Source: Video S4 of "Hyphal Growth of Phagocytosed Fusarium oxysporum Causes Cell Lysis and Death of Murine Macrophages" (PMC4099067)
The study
The authors add germinated microconidia (germlings) of the filamentous fungus F. oxysporum f. sp. lycopersici, wild-type strain 4287, to cultured J774.1 murine macrophages and follow individual cells by live video microscopy, looking at migration, uptake, the fate of both partners and macrophage division.

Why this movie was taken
It is a single-cell example from the part of the study on division of macrophages in the presence of the fungus. Germlings were grown for 8 h, surface-stained with FITC (green) and added at a 3:1 ratio. The authors take loss of FITC signal as a sign that a fungal cell is inside a macrophage. Macrophages carry LysoTracker Red (red), used as a phagosome dye. The grey background appears to be transmitted light. Single panel, 37°C, DeltaVision Core microscope. Images were taken every 1 min; the printed clock says "sec" (0 to 327) but advances about one unit per frame, so it most likely counts minutes. No scale bar visible.

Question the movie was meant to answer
What happens to the central macrophage and the germlings around it over the recording, and if the macrophage enters division, how does that proceed and end?

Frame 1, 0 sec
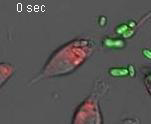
J774.1 macrophages are adherent, motile and still proliferating phagocytes, here sharing a dish with *Fusarium* germlings, walled fungal cells that can keep elongating into hyphae. Normally a macrophage recognises wall sugars through surface receptors, pushes actin-driven membrane around the particle and fuses the resulting phagosome with lysosomes. LysoTracker, a weak base trapped at low pH, reports those acidic compartments; FITC marks the fungal surface. The experiment asks whether a cell handling such large, growing prey can still round up, segregate its contents and cut itself in two.

At the start the central macrophage is in interphase, spread and spindle-shaped, with a thin tail at one end and its blunt end toward the germlings. That polarity suggests it is migrating, or recently was, toward them, though one frame cannot show movement. Its acidic compartments cluster in the blunt half, probably lysosomes gathered near the centrosome. Beside them, at the cell margin, lies a refractile, two-part body without FITC, probably a germling already taken up by the authors' criterion, although a poorly stained one attached to the surface would look similar. Most nearby germlings are strongly FITC-positive, short and apparently free, so most of the local prey is still uneaten.

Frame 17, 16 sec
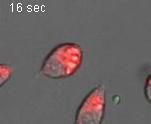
The central macrophage has eaten the germlings at its blunt end, which confirms that this was its working front. By clock 3 it holds an elongated germling there, already dimmer in FITC, and a small one touches its margin. By clock 8 both are drawn inside a smooth outline and their FITC is gone, while a germling beside a neighbouring macrophage stays bright. Local loss within minutes fits phagosome acidification, since acid quenches fluorescein. Rounded and elongated LysoTracker-positive bodies now pack the front half, probably phagosomes fused with lysosomes. The jump in LysoTracker at clock 16 occurs in every macrophage, so it is probably display scaling.

The cell has also shortened to a teardrop and withdrawn most of its tail. This could be recovery of membrane and adhesion after feeding, or early mitotic rounding, but nothing yet shows division. Neighbours compete for prey: the macrophage below extends a ruffled process, then retracts it, and few free germlings remain.

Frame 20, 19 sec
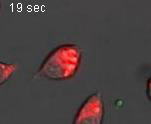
The central macrophage is holding its meal rather than entering division. It stays a polarised teardrop with LysoTracker-positive compartments packed in the front half, and a thin tail draws out again at the rear by clock 18–19. A cell rounding for mitosis would be expected to lose that polarity, so the earlier shortening now looks more like a change of shape after feeding.

The rear half holds a rounded, grainy zone that excludes LysoTracker, probably the intact nucleus pushed back by the crowded phagosomes; without a DNA marker this is only a guess. No FITC reappears in the cell, so the swallowed germlings show no sign of escape.

Outside, the remaining germling keeps its FITC and shifts slightly as if loosely attached, while the neighbour beside it pulls its tip back a little without touching it. The stronger LysoTracker at clock 19 comes with a darker background, so it does not show further acidification.

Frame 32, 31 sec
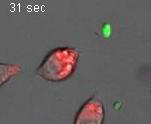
The central macrophage is still processing its meal in interphase, but new prey has now arrived near its feeding front. A brightly FITC-positive germling, absent at clock 29, lies less than a cell length away at clock 31. So abrupt an arrival points to settling or drifting in through the medium, since growth could not carry a fungus that far in two minutes. Its strong FITC fits a cell still outside.

Inside the macrophage, the LysoTracker-positive compartments shift against one another, and the dark gaps between them change position while the cell body barely moves. Motor transport and phagosome fusion or fission could both do this, though single compartments cannot be followed well enough to choose. The rounded, LysoTracker-free zone persists behind them, consistent with an intact nucleus, and the rear tail shortens again.

The macrophage behind it pushes its tip closer. The one below flickers a thin ruffle but leaves the dim germling uneaten, so weak FITC alone does not prove uptake.

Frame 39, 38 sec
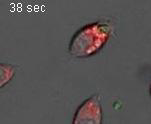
The central macrophage has hunted down and captured the newly arrived germling, so its earlier meal has not exhausted its appetite. Thin membrane threads reach toward the prey at clock 32–33, followed by a broader process carrying LysoTracker-positive compartments. By 36 the cell body has surged forward and its front cups the germling, which stays almost in place. Actin probably drives the front while myosin squeezes the rear forward. Whether a diffusible fungal cue or a filopodial touch guided this is unclear.

The waist at clock 36 is not a cleavage furrow: it vanishes by 37, and the probable nucleus stays whole behind it.

The germling's FITC collapses between 36 and 38, while the uneaten germling near the lower macrophage keeps its own. This local loss again suggests acid quenching. LysoTracker-positive compartments crowd against the germling without filling its position, so lysosome fusion is not yet shown, and ruffles still flicker at the front.

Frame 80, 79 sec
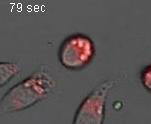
The central macrophage has stopped hunting and is rounding up, the first credible sign that it may be entering mitosis. The captured germling's FITC falls to background by clock 40, while the uneaten germling near the lower macrophage keeps its own, so this meal too is probably inside. Both ends of the cell are still pointed at 45, but they retract by 52. The cell is nearly spherical by 72–79, drawing its front back from the capture site, and its edge gains a thick refractile border as it grows taller. In dividing cells, loosened adhesions, cortical myosin tension and osmotic pressure drive such rounding. Without a DNA marker, stress or detachment remains possible, though no blebbing is visible and the retained LysoTracker argues against widespread lysosome rupture.

The acidic compartments stay packed on one side, leaving the LysoTracker-free zone opposite. No chromosome plate or furrow is visible, so an uneven split of this cargo is only a possibility.

Neighbours keep foraging: the ruffled front of a macrophage to the lower left closes over a FITC-bright germling at 66–68, and the germling dims within that front until its FITC is gone by 72, as expected for uptake. The germling beside the lower macrophage remains uneaten.

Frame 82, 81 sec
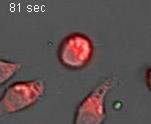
The central macrophage is holding its rounded state, with no step toward division yet. It stays a smooth sphere in one place, without blebs, furrow or visible chromosome plate. Its acidic compartments remain crowded on one side. The LysoTracker-free zone opposite no longer has to mean an intact nucleus, because a spindle region can also exclude organelles after the envelope breaks down. Mitotic arrangement of chromosomes commonly takes tens of minutes in cultured cells, so two quiet minutes fit early mitosis but do not prove it.

LysoTracker rises in every macrophage at once, with haze around them and blurrier compartments, so focus or display scaling is likelier than new acidification.

The neighbour to the lower left keeps remodelling its front: a broad, ruffled fan at 79–80 folds back into a compact tip by 81, probably as actin protrusion gives way to myosin-driven retraction. The lower macrophage keeps its slender process but leaves the adjacent FITC-positive germling uneaten.

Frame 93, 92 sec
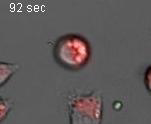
The central macrophage is still holding its rounded state, now for about 20 minutes since it became nearly spherical, while its neighbours keep crawling. That sustained, unblebbed rounding fits a cell waiting in mitosis for its chromosomes to align, but it does not elongate or furrow, so anaphase has no visible sign. Its LysoTracker-positive compartments stay crowded on one side, opposite the LysoTracker-free zone. If division follows along the axis between these zones, one daughter could inherit most of the fungal cargo.

The lower macrophage is repolarising: its slender process shortens by 85, and by 92 its front is broad, with ruffles and fine spikes, probably as actin protrusion spreads from one tip to the whole margin. It still ignores the FITC-positive germling beside it.

The lower-left macrophage withdraws, and a small refractile, weakly FITC-positive germling appears beside it at 83, where open medium lay a minute before. It has probably settled from above, as an earlier one did near the central cell. It then shifts along with the retreating margin and leaves view by 92, perhaps loosely attached. The germling this macrophage took in earlier dimmed inside its front, so the newcomer need not be the same one.

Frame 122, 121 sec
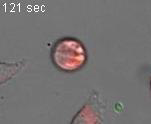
The central macrophage remains rounded, now for nearly 50 minutes since it became almost spherical, but its contents are being rearranged. Between 97 and 111 the LysoTracker-positive compartments separate into an arc of distinct bodies against the cortex, and the LysoTracker-free zone beside them becomes clearer. A spindle and its chromosomes could exclude fungal cargo this way, although an intact nucleus could too.

By 116–121 the arc loosens and straight streaks, some LysoTracker-positive, reach across the cell, with a dim band between them. These are probably long fungal bodies lying side by side and coming into view as cargo shifts, so the one-sided inheritance I suggested is less certain. A chromosome plate seen on edge could also give a dim band, and a focus change could contribute. With no elongation or furrow, anaphase is still not shown; the long rounding fits metaphase or a mitotic delay.

The lower macrophage gathers its broad front into a tapered tip by 97, then spreads a thin ruffle toward the FITC-positive germling by 121. It has not engulfed the germling, whose hollow outline fits surface staining seen at a new focus.

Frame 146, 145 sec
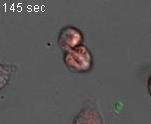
The central macrophage is now attempting cytokinesis, which settles the earlier doubt: its rounding was mitotic. It stays round until about clock 125, more than 50 minutes after becoming nearly spherical, then by 128–129 it elongates and a furrow cuts in from one side. An actomyosin ring probably drives this. By 133 two lobes are distinct.

Stiff cargo lies in the way. From 127 two long, parallel bodies, probably swallowed germlings that have elongated, lie obliquely in the larger lobe with a dark gap between them. By 140–145 a pale, straight body continues from that lobe through the waist into the smaller one. A walled fungal cell there could keep the ring from closing, though obstruction is inferred from position.

Division is untidy in other ways. By 137 a third lobe bulges beside the furrow, then merges with the larger lobe by 141. It could be a bleb relieving cortical pressure or a failed tripolar split; without a DNA marker I cannot tell. The smaller lobe is nearly LysoTracker-free at 129 but contains signal from about 133, so both sides receive acidic compartments. At 145 the unequal lobes still touch at a narrow waist, so abscission is not shown.

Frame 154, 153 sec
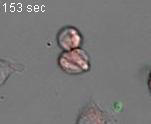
The two daughter lobes stay joined at a narrow waist, and a fungal body rather than a slim midbody may be what keeps them joined. At 145–146 a straight, pale strip still runs from the long body in the larger lobe across the waist, too straight and too continuous with that body to be simply a strip of cytoplasm. At 147–151 it cannot be followed across, and the waist looks short and dark; by 152–153 a pale streak meets the waist again. The ring may have tightened around the body, or the body may have tilted out of focus, so furrow closure and abscission are both unproven.

The cortex is still unsettled. A clear, nearly LysoTracker-free bulge swells on the larger daughter beside the furrow at 148–149, crumples at 150 and is gone by 153. That rise and collapse fits a bleb, pushed out by pressure and then retracted by myosin, which makes a bleb likelier for the earlier third lobe too.

One long body ends at a corner of the larger daughter by 152–153, as if a stiff fungal wall were deforming the soft cell. The other daughter becomes a smooth sphere, its acidic compartments gathered on one side, so both inherit LysoTracker-positive cargo. The fall in LysoTracker at 146 affects the other cells too and is probably display scaling.

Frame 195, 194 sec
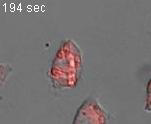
The macrophage is undoing its division: the two daughter lobes merge back into one cell. From about 155 to 180 a straight body, LysoTracker-positive once the signal brightens, runs from the larger lobe through the waist into the smaller. It has a thick refractile end and a thinner shaft and is about twice as long as the elongated germling swallowed at the start, so it is probably a germling that grew a hypha, though two bodies end to end could look alike. Such a wall in the furrow would block abscission mechanically; in J774.1 macrophages holding *Candida*, hyphae spanned both daughters in every failed division (PMC3430961).

By 181–186 the body no longer crosses visibly, and the smaller lobe becomes a sphere with a granular, LysoTracker-free zone, possibly a re-forming nucleus. The narrow waist then opens abruptly between 186 and 187, nearly an hour after furrowing began, and by 188 one outline encloses both sets of acidic compartments. It spreads by 194. The unsealed furrow has apparently regressed, probably leaving a binucleate cell; without membrane or DNA markers, tightly overlapping daughters cannot be excluded.

Between 174 and 180 the lower macrophage ruffles around its long-ignored germling, whose FITC disappears, suggesting uptake.

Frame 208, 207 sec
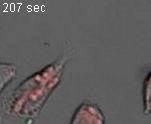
The re-fused macrophage has gone back to interphase-like crawling and moves as one unit, which strengthens the case that its furrow regressed and weakens the alternative of two overlapping daughters. A thin, ruffled lamella, probably actin-driven, forms at one lower corner by 196–198 and broadens by 200–203. The body then stretches behind it, and from 203 the rear pulls forward, leaving thin retraction fibres at 207.

At 194–198 straight LysoTracker-positive bodies cross almost at right angles and the outline looks boxy, as if stiff fungal walls were propping the cell open. As it elongates, this cargo lines up along the direction of travel. LysoTracker-poor zones flank it on either side at 207, possibly two nuclei, though a DNA marker would be needed.

A FITC-positive germling lies just ahead of the front at 207, so the cell may be hunting again, but chance contact is possible. No FITC reappears inside. LysoTracker falls in all cells at 205, probably through display or focus.

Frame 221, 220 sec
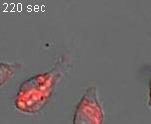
The re-fused macrophage has reversed direction, still moving as one cell, so its failed division has not disabled migration. Until 211 its lower front keeps advancing, while the rear trails a long retraction fibre still anchored where the cell had been. By 214 the front has collapsed into a smooth, compact edge. A short process then grows at the old rear, and by 220 it spreads as a thin veil along that fibre while the body shifts back after it. Rac-driven actin assembly has probably switched ends, with myosin contracting the former front.

The germling touched that front at 209. From 214 to 218 a small bright body clings to the retracting tip, and by 220 a LysoTracker-positive spot lies just inside. This may be uptake, but the germling could also have been left out of view.

LysoTracker-poor zones still flank the central cargo, so two nuclei remain possible but unproven. LysoTracker rises in the neighbours too, probably through display or focus. The lower macrophage extends a ruffled tip of its own.

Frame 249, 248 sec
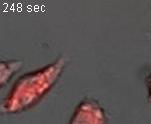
The re-fused macrophage is being pulled toward both ends, so its latest reversal stalls and it stretches instead of travelling. Until 229 the veil at its upper end thickens into a stout process and LysoTracker-positive compartments move into it, probably carried by flowing cytoplasm or microtubule motors. By 239 a thin, ruffled lamella appears at the opposite end; the body extends into it by 243, while the upper process tapers. At 248 the cell is a spindle pointed at both ends, probably because two actin-driven fronts compete and neither end detaches. Stiff fungal cargo along the axis could help hold this shape, but no single germling can be followed.

The cell neither rounds again nor splits, more than 50 minutes after re-fusing, which supports a lasting failure of cytokinesis. The LysoTracker-poor zones, clear until 234, become less distinct as focus shifts, so two nuclei remain unproven. No FITC-positive germling is visible. The lower macrophage withdraws its tip and briefly pushes out a clear bulge at 239, probably a bleb or ruffle.

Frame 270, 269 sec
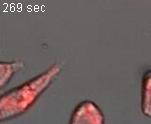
The re-fused macrophage has broken its tug-of-war: the lower-left end wins and the cell crawls that way as one unit. That end reaches the edge of view by clock 255 and keeps going, carrying the body with it. The upper end makes a last small ruffle at 258, then narrows into a tail with a blunt tip and a faint fibre by 269. Actin protrusion probably now dominates at one end, while myosin pulls in the other, whose adhesions release slowly.

The LysoTracker-positive cargo gathers into a dense cluster behind the leading half from 262. A dark line crosses the cell just behind it from 252 onward, probably the edge of a swallowed fungal wall or a gap between phagosomes. The outline does not pinch there, so it is not a new furrow. LysoTracker-poor areas ahead of the cluster do not resolve into two nuclei.

FITC returns in both neighbours. A spot appears near the tip of the lower macrophage at 260–262, within the cell that took up the long-ignored germling, and the right-hand neighbour shows FITC from 261. Swallowed germlings may be regaining fluorescence as acidity falls, but display scaling or newly attached fungus could contribute. The right-hand signal vanishes at 268 and is faintly back at 269, so that dip looks like focus rather than quenching.

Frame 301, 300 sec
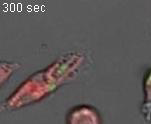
The re-fused macrophage reverses again, so the win of its lower-left end was temporary. It keeps pulling that way until about 284. By 290 its old tail has broadened into a lamella with a thin veil, and by 300 the body has moved back behind it, leaving the former front as a narrow, trailing tip. Actin assembly has probably switched ends again. Dark round bodies fill the new front at 300, perhaps macropinosomes formed by ruffling, or other vesicles.

FITC returns: a weak spot within the LysoTracker-positive cluster at 279–284 becomes distinct at its edge by 290, and a second appears nearer the front by 295. A swallowed germling may have regained fluorescence as its phagosome lost acidity, or new germlings may be attached. FITC also rises in the right-hand neighbour, so display scaling may contribute, and fungal escape is not shown.

The lower macrophage loses its taper and becomes smoothly rounded by 279, possibly entering mitosis, though much of it is out of view.

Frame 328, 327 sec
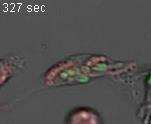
The macrophage appears to lose acid control over part of its fungal cargo. Two FITC-positive bodies travel inside its outline throughout, one near the front and one at the edge of the LysoTracker-positive cluster. Then, between clock 324 and 325, several rounded bodies in the middle of that cluster become FITC-positive within one frame, and by 327 LysoTracker around them has fallen to less than half its level relative to the lower neighbour. LysoTracker dims in other cells too by 322, which is probably display, but this later drop is local: the granules along the rim and the neighbours change little. One of the bodies was already there as a refractile, FITC-negative particle, so it has regained fluorescence rather than newly attached. A local pH rise relieving fluorescein quenching, through membrane leakage or failed proton pumping, is the likeliest cause; focus could contribute. No hypha visibly breaks out.

The cell still crawls: its ruffled veil grows from 304, swings toward the right-hand neighbour and nearly meets it by 327, while the rear trails a long retraction fibre. It ends as one undivided cell, probably binucleate, with its fate open. The lower macrophage stays round for nearly 50 minutes without a visible furrow, so mitosis there remains unproven.

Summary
Macrophages catch *Fusarium* germlings with actin-driven processes and enclose them in compartments that acidify, trapping LysoTracker and probably quenching the FITC on the fungal wall. If the clock counts minutes, the central macrophage took up germlings at its front by about 8 and caught another at 32–38, whose FITC was gone by 40. It then withdrew both ends by 52, was nearly spherical by 72–79 and stayed round until about 125, probably in mitosis. A furrow, presumably actomyosin-driven, began at about 128 and had formed two lobes by 133. They bulged and stayed in contact, and a straight body, probably an elongated germling, lay across their waist at 140–146 and again at about 155–180. The waist opened abruptly between 186 and 187, leaving one outline. The re-fused cell spread and crawled, reversing direction several times, so failed division did not stop migration. FITC reappeared in two neighbours from about 260 and in the central cell from 279, with a second spot at 291. At 325 more fungal bodies became FITC-positive as LysoTracker fell around them, suggesting partial loss of acidity. The cell ended whole and motile.

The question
The movie answers this partly, but the visible outcome is clear. The central macrophage takes up several germlings (0–8, 32–40), rounds up (52–79), furrows into two lobes (128–133), stays joined, then merges back into one cell (186–188) that moves as a unit until 327. Cytokinesis therefore starts and apparently fails. The probable fungal body across the waist offers a mechanical cause, and it matches J774.1 macrophages holding *Candida*, where hyphae spanned both daughters in every failed division and the daughters fused on average 45 minutes after cytokinesis began (PMC3430961); here it took nearly 60. One cell cannot prove it. Chromosome segregation, two nuclei and furrow closure remain unproven without DNA and membrane markers. Returning FITC shows that its loss cannot by itself establish lasting enclosure. Neither hyphal breakout nor death of the central macrophage is seen.

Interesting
1. Fungal cargo may lose acidity late (324–327): FITC appears within a frame where LysoTracker then falls, while the cell's rim granules change little. Expanding *Candida* hyphae damage phagosome membranes and raise their pH (PMC6134096). In the study's movie of a successful division (Video S3), FITC return and LysoTracker loss accompany collapse of both daughters, so this cell may be at an early stage of the same course. Moderately confident, since focus could contribute; test with ratiometric pH dyes and galectin-3 damage reporters.

2. Rounding lasts about 50 minutes, from about 72 to 125, before furrowing. The fungus-laden macrophage that divided successfully in Video S3 stayed round for roughly 35. Bulky cargo might delay spindle assembly or chromosome alignment. Low confidence, with one cell of each kind and no uninfected control or DNA marker; compare mitotic timing in histone-labelled cells holding no fungus, killed germlings or size-matched beads, and ask whether blocking the spindle checkpoint shortens it.

3. The re-fused cell repeatedly switches its front (by 214–220, 239–255 and 284–290). Extra centrosomes after failed cytokinesis, stiff cargo or local prey cues could unsettle polarity. The reversals are clear, their cause is not; label centrosomes and nuclei and track persistence in cells made binucleate with and without fungus.

